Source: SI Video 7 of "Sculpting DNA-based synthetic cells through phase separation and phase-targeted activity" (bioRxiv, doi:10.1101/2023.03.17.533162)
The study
The authors build cell-like objects, with no living cells, from cholesterol-bearing DNA nanostars. Two nanostar types, A2 and B1, form a condensate with an inner A2-rich core and an outer B1-rich phase. It is coated with a porous shell of small lipid vesicles. The A2 nanostars carry a DNA template for the Broccoli RNA aptamer. Before filming, an invader DNA strand was added to disassemble the B1 nanostars, and the sample was washed.

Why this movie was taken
It is one of several examples of a lipid-coated synthetic cell given T7 RNA polymerase and transcription mixture. Three panels show the same object: left, Broccoli RNA bound to the dye DFHBI (cyan, epifluorescence); middle, the lipid shell labelled with Texas Red DHPE (red, epifluorescence); right, bright field. The printed clock runs from 0 to 1220 min over 44 frames, about 28 min apart if evenly spaced. Scale bar 20 µm.

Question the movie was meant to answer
When and where does Broccoli signal appear, if at all, and do the size or shape of the synthetic cell and its lipid shell change over time?

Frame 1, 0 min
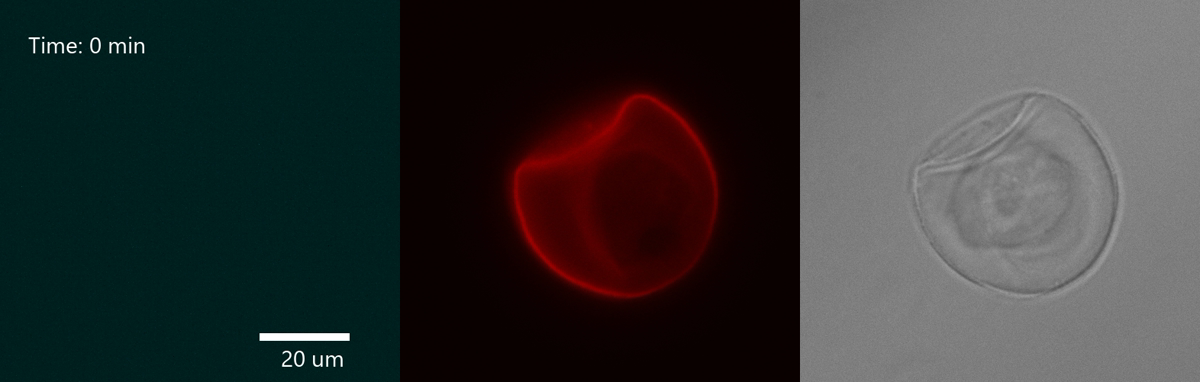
This synthetic cell is a DNA condensate inside a shell of small lipid vesicles, and it is at the starting point for transcription, with no detectable RNA product yet. Cholesterol-bearing nanostars stick together into a gel-like or liquid phase. The A2 phase acts as a nucleus-like core holding the Broccoli template, while the B1 phase originally filled the space between core and shell. T7 polymerase and nucleotides should enter through the porous shell and transcribe the template. Folded Broccoli then makes DFHBI fluoresce, so that signal reports accumulated RNA, and its location depends on both synthesis and escape.

The invader appears to have already removed much of B1: bright field shows a textured core, nearly 30 µm across, separated by a smooth, low-contrast space from a shell about 45 µm wide. The Texas Red lipid forms a continuous rim, so the vesicle coat has survived the loss of the phase it was built on. One side is buckled inward with a sharp fold, probably because the shell is flexible and has lost its internal support, though washing could also have dented it. A fainter lipid band inside the rim borders a dim patch just over 20 µm across, perhaps a thinner area of coat above or below focus. The movie will test whether the core makes and retains RNA, and whether the shell holds its shape.

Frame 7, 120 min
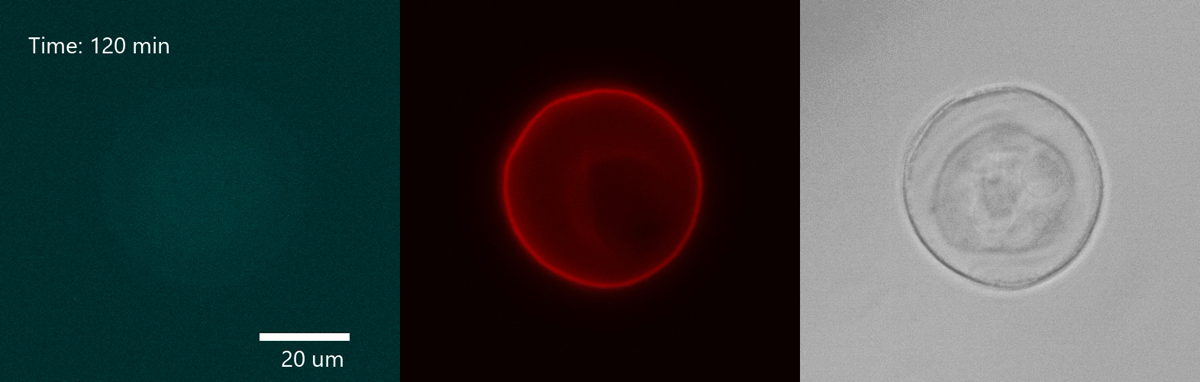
The core has begun making Broccoli, and the collapsed shell has reinflated over the same period. DFHBI signal is barely above background by 20 min, clear by 40 min, and strengthens through 120 min. It already has two levels: highest over the core, then a weaker zone that ends at the shell. RNA is therefore probably made in the A2 core and leaves into the lumen, though epifluorescence also favours the thick centre. A trace of DFHBI signal also follows the shell. The surroundings brighten too, which may reflect RNA escaping through the pores.

The buckle shallows slowly until 80 min, is nearly gone by 100 min, and leaves a round shell at 120 min. Its width stays near 44 µm, so the lipid coat probably unfolded to enclose more volume without stretching much. Osmotic pressure from trapped RNA and its counterions could drive this, but so could slow equilibration with the transcription mixture. The core swells from about 28 to 31 µm, starting early, perhaps as the mixture loosens its DNA network, and a rounded pocket is visible inside it from about 40 min.

The dim lipid patch and its bordering band persist but contract to about 17 µm across as the shell rounds up, perhaps because coat gathered around the patch spreads out.

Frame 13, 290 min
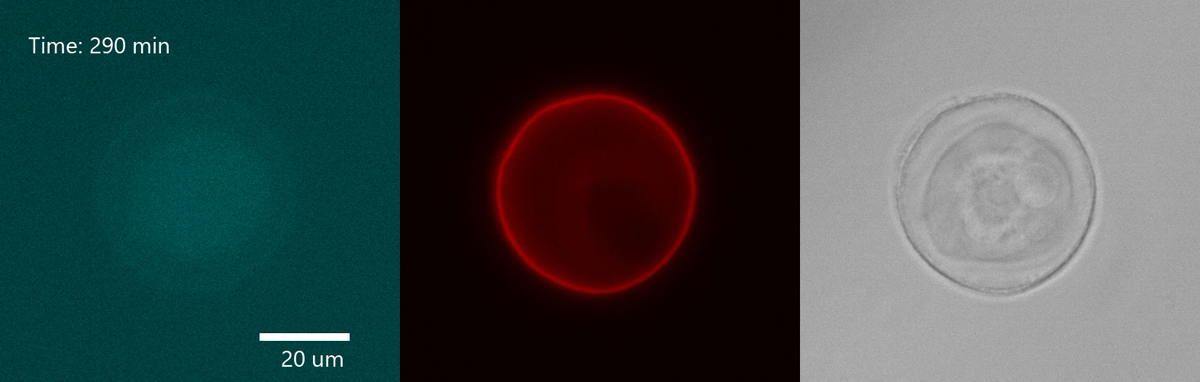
The core keeps transcribing, and its Broccoli RNA pulls further ahead of what the rest of the cell holds. DFHBI signal climbs steadily from 120 to 290 min, and the core's excess over the surroundings nearly doubles. The two levels become easy to see: a brighter disc matching the core in size and position, and a dimmer zone reaching the shell. Thickness alone would not clearly favour the core's outline, so RNA is probably made there faster than it diffuses out, or is slowed by the DNA network. The surroundings also brighten substantially, consistent with escape through the porous shell, though product from other cells or template in solution could contribute.

The core swells slowly from about 31 to 33 µm, and its texture softens. The rounded pocket seen since the first hour blurs around 140 to 200 min and returns in the same place by 230 min with a paler centre, so it probably went out of focus rather than forming anew. It may be a fluid-filled void in the DNA network. The inner lipid band fades, but the continuous shell stays near 44 µm, so further RNA accumulation has not measurably expanded it.

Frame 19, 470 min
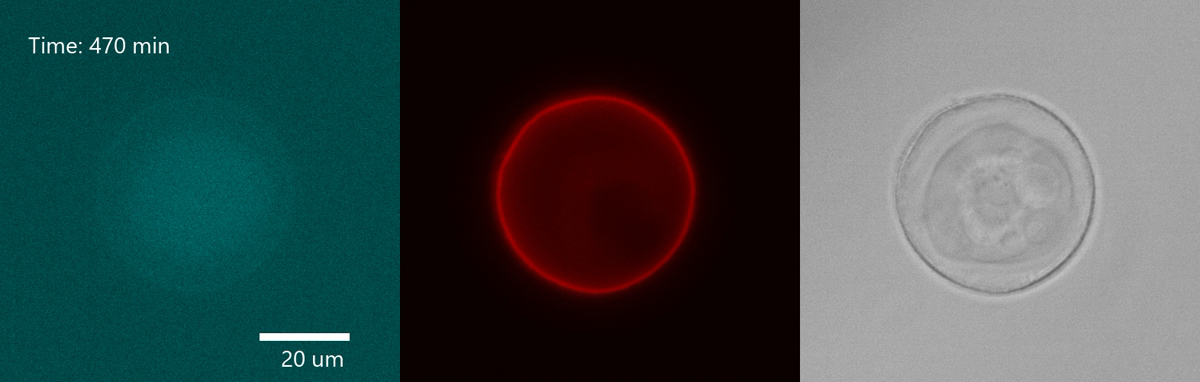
Transcription is still running almost eight hours in, and Broccoli RNA keeps building up in the core. DFHBI signal rises gradually from 290 to 470 min, somewhat more over the core than in the surroundings. The two-level pattern therefore sharpens, with a bright core inside a dimmer zone that ends at the shell. The growing core excess supports synthesis at the A2-anchored template, with RNA leaving the DNA network slowly. Much of the rise is nevertheless shared with the exterior, which fits continued leakage through the porous shell, though RNA made elsewhere could add to it.

The core's outline stays near 33 µm and its interior no longer expands, so its earlier swelling has levelled off. The large pocket persists, and a smaller rounded one beside it, already faintly visible, becomes better defined. These are probably fluid-filled spaces whose edges sharpen as the nanostar network relaxes, though a small focus change would look similar, and nothing here shows what they contain.

The lipid shell remains round, continuous and about 44 µm wide, so accumulating RNA still does not measurably stretch it.

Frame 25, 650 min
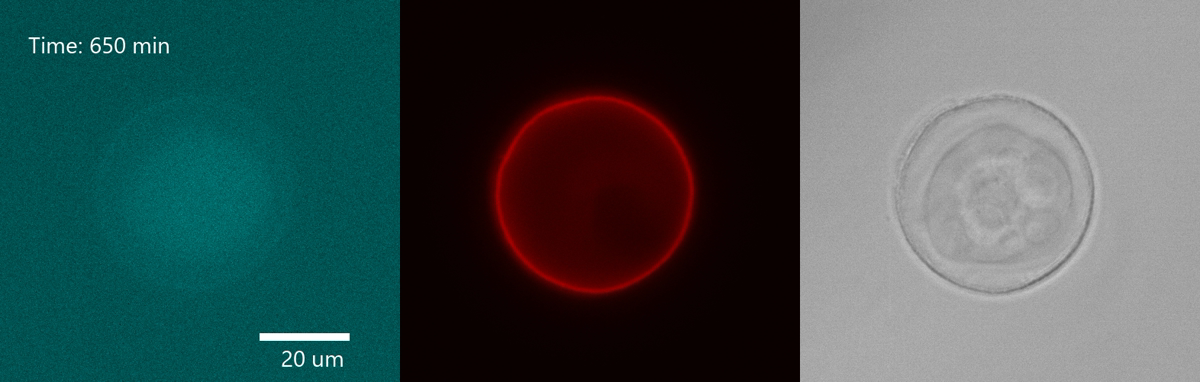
The synthetic cell is still gaining Broccoli signal at nearly 11 hours, but the amount its core holds above the surroundings is levelling off. DFHBI signal climbs without a jump from 470 to 650 min, remaining highest over the core, with a dimmer zone out to the shell. The surroundings rise almost as much, so the core's excess grows only about a tenth. RNA is probably still being made somewhere in the sample, with polymerase and nucleotides not yet exhausted, while in this core synthesis comes close to balancing escape. Because light from the bath above and below adds to the core signal, the shared rise cannot be counted as RNA kept in the core.

The core stays near 33 µm and its pockets keep their arrangement, so the DNA network has probably settled close to a mechanical balance. The shell holds at about 44 µm, which suggests that its pores relieve osmotic pressure or that the lipid coat resists stretching. The dim lipid patch stays in the same place but continues to lose contrast, so the shell shows no obvious rotation, while slow spreading of lipid or a focus drift could be evening out the coat.

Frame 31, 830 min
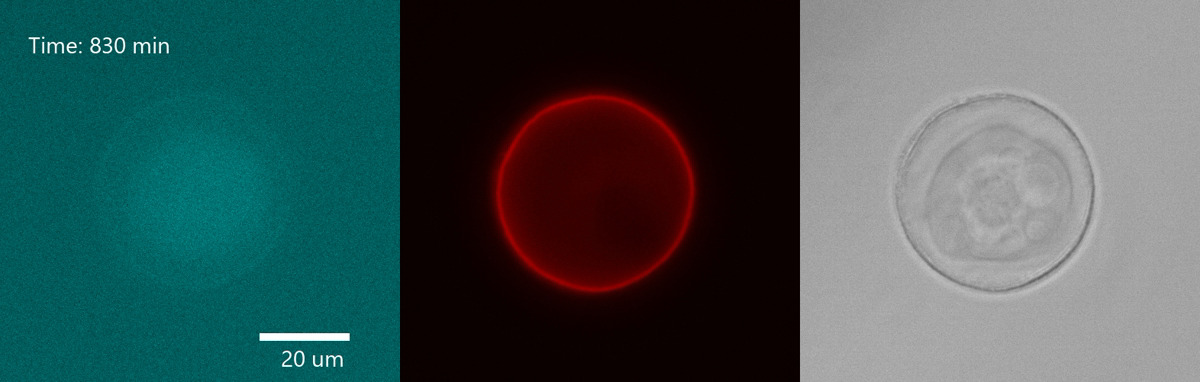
Broccoli signal keeps rising at nearly 14 hours, at only a slightly lower pace than before, but the gain is now almost entirely shared between the cell and its surroundings. Between 650 and 830 min DFHBI signal climbs nearly as much outside as over the core, so the core's excess grows by only about a twentieth. The core remains brightest, so it still holds or makes extra RNA, with synthesis there roughly matching escape. The zone between core and shell keeps the same small lead over the exterior and only looks fainter because the whole field is brighter. The shared rise fits RNA leaking into the bath from this cell or others, although a drift in background would look similar.

The core has begun to contract: its average width falls by about 2%, its interior texture shrinks with its outline, and the pockets keep their arrangement. The DNA network may be tightening as the ionic or osmotic balance across it changes, for example as RNA accumulates outside, but nothing here shows the cause. The lipid shell remains intact at about 44 µm, with its dim patch still in place, so hours of continued RNA accumulation have neither stretched nor ruptured it.

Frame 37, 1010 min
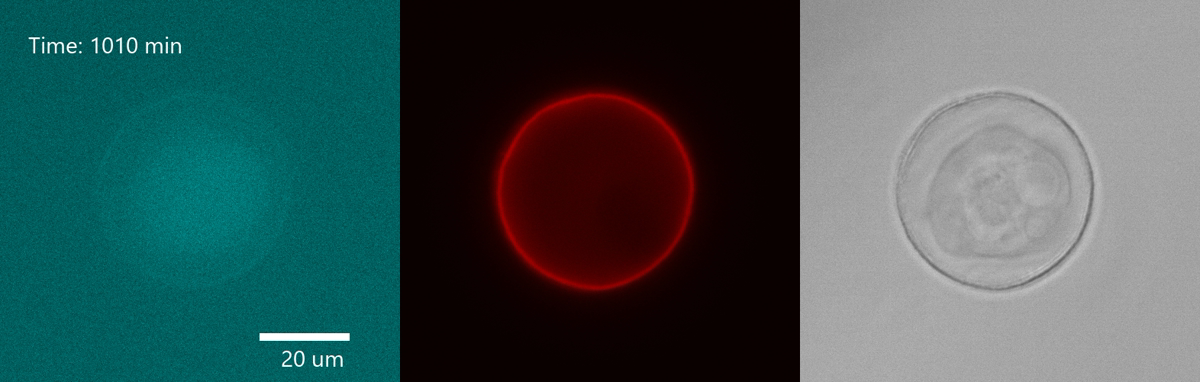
The core keeps contracting while Broccoli signal pauses at almost 17 hours. DFHBI signal rises until about 920 min and then stays level to 1010 min, over the core and outside alike, while the core's excess barely changes. RNA synthesis could have slowed until it balances escape and degradation. However, RNA already in the bath gives no reason for core and exterior to level off together, and two companion cells show no such pause at these clock times. A drift in illumination or background is therefore at least as likely. A core that still outshines the lumen means some RNA is held in the DNA network, or is still being made there.

The faint DFHBI rim at the shell remains, no stronger on average than before. The equally bright lipid gave no rim at the start, so Texas Red bleed-through cannot explain it, nor can dye in the lipid alone if the dye was present from the start. Some RNA may sit at the vesicle coat, perhaps on residual cholesterol-anchored nanostars, though refraction at the shell could contribute.

The core loses about another 2% of its width, and its pockets draw closer together with the outline, so the whole network is shrinking rather than just its edge blurring. The intact shell stays close to 44 µm.

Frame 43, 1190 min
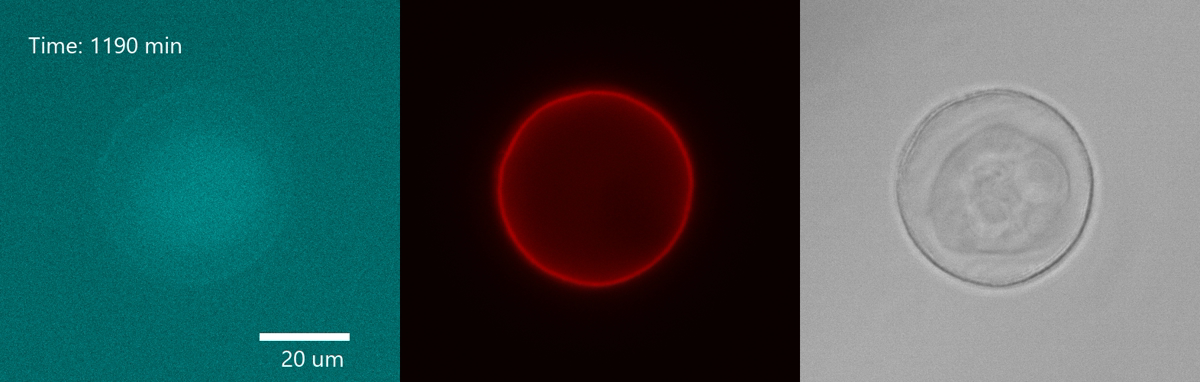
The synthetic cell is in a late phase at nearly 20 hours in which Broccoli signal climbs again, but no faster in the core than in the bath. DFHBI signal stays level until about 1070 min and then rises steadily to 1190 min, by the same amount over the core and outside, so the core's excess does not change. This fits RNA still being made in the sample while this core releases as much as it makes, though RNA trapped in the DNA network while product from elsewhere brightens the bath would look similar, as would a drift in background.

The space between core and shell keeps its small, steady lead over the exterior, so the movie does not show it equalising with the bath. The faint DFHBI rim persists without a clear gain overall, looking sharpest along the side that was once buckled.

The core shrinks by a further 2% and its pale pocket becomes less distinct, through slow tightening of the network or a focus change. The shell stays round and intact at about 43.5 µm, so its early reinflation has lasted.

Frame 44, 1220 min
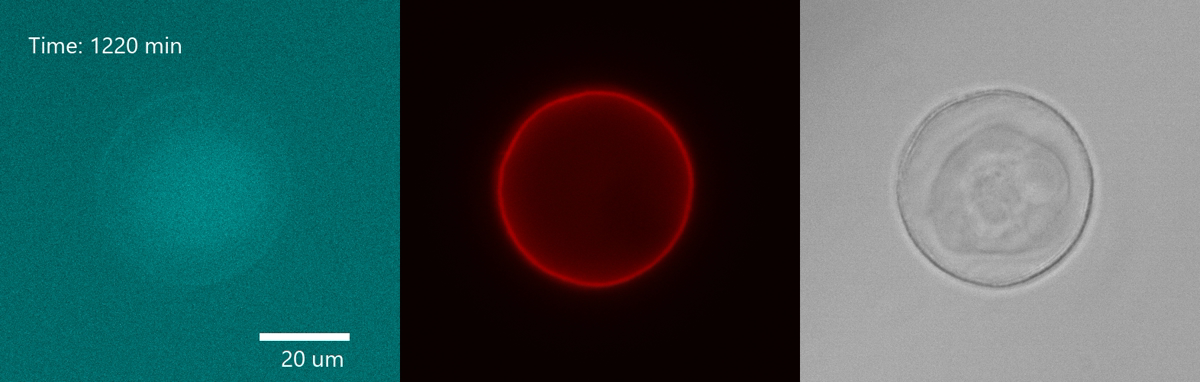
The synthetic cell is nearly unchanged over the last half hour: Broccoli signal rises slightly and equally over the core and in the surroundings, continuing the preceding trend, and the core's excess stays the same. RNA synthesis and loss in the core are therefore either close to balance or both very slow, and this short interval cannot separate them. The core still outshines the lumen, so the DNA network still holds some RNA or still makes it. The faint DFHBI rim at the shell remains.

The core keeps its angular outline and internal pockets, and the continuous lipid shell stays round at about 43.5 µm. Across the movie, then, RNA appears within the first hour, concentrates in the template-bearing core and probably leaks through the porous coat. The core's excess is largely established by about 600 min, and later gains are mostly shared with the bath. Shell reinflation and most core swelling come early; the core then holds its size until about 600 min and slowly gives back much of its swelling. About 40% of the core's final RNA excess was already present at 100 min, when the dent had nearly gone, so timing alone does not rule trapped RNA in or out as the cause.

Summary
This synthetic cell has a DNA-nanostar core carrying the Broccoli template, inside a porous shell of lipid vesicles. T7 polymerase and nucleotides should enter through the shell and transcribe the template, and folded Broccoli makes DFHBI fluoresce. At 0 min the cell has no detectable RNA, its shell is buckled, and a low-contrast space surrounds the core, probably where B1 was removed. Broccoli signal is just detectable by 20 min and clear by 40 min, already strongest over the core. The shell reinflates over the first 100 to 120 min to a round outline about 44 µm wide, while the core swells from about 28 to 31 µm, then to 33 µm by 290 min. The core's RNA excess over the surroundings is largely built by about 600 min. Afterwards the signal keeps rising to 1220 min, apart from a pause around 920 to 1070 min, but core and exterior rise together, as expected if core synthesis nears balance with escape while the bath fills. From about 600 min the core slowly contracts, losing about 7% of its width. Rounded core pockets are visible from 40 min and persist, and the shell stays intact.

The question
The movie answers when, where and how shape changes clearly, but the causes only partly. Broccoli signal is absent at 0 min, clear by 40 min and strongest over the core throughout (frames 40, 290, 650, 1010 and 1220 min), with a weaker lumen signal and a rising exterior. The shell changes from buckled at 0 min to round by about 120 min. It then holds near 44 µm, ending only about 2% narrower, without rupturing or collapsing again. The core enlarges early, holds its size from about 290 to 600 min, then shrinks to about 31 µm. The movie cannot show whether all exterior RNA came from this cell, or whether transcription drove the reinflation, because there is no polymerase-free control. Companion cells help a little: one rounds up within about 80 min, while another keeps its dent to 1220 min although its core becomes strongly Broccoli-positive, so RNA accumulation alone does not guarantee reinflation.

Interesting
1. The shell reinflates while RNA is still building up. About 40% of the core's final excess is present at 100 min, so timing does not settle the cause. Equilibration with the transcription mixture, ions drawn in by the DNA core, or early RNA could each restore its volume. The dented companion cell suggests that coat stiffness, leakiness or attachment also matters. Omitting polymerase or nucleotides would test it, as would changing osmolarity.

2. The core swells and later contracts, carrying its angular outline and pockets with it. This suggests a gel-like nanostar network that changes volume without flowing into a sphere. Confidence in the contraction is good, because outline and interior texture shrink together, by far more than the shell; its cause is unknown. Shifting ions or osmotic balance as RNA fills the bath could do it. Changing salt or RNA in the bath without transcription, and confocal imaging of labelled A2, would test this.

3. A faint DFHBI rim lies at the shell from about the first two hours onward, with little later growth. Its absence at 0 min, when the lipid is already bright, argues against bleed-through. RNA may bind the coat or residual anchored nanostars. Confidence is low, because refraction could produce it. Confocal imaging of lipid-coated cells without template, and of shells given purified Broccoli or dye alone, would separate these.

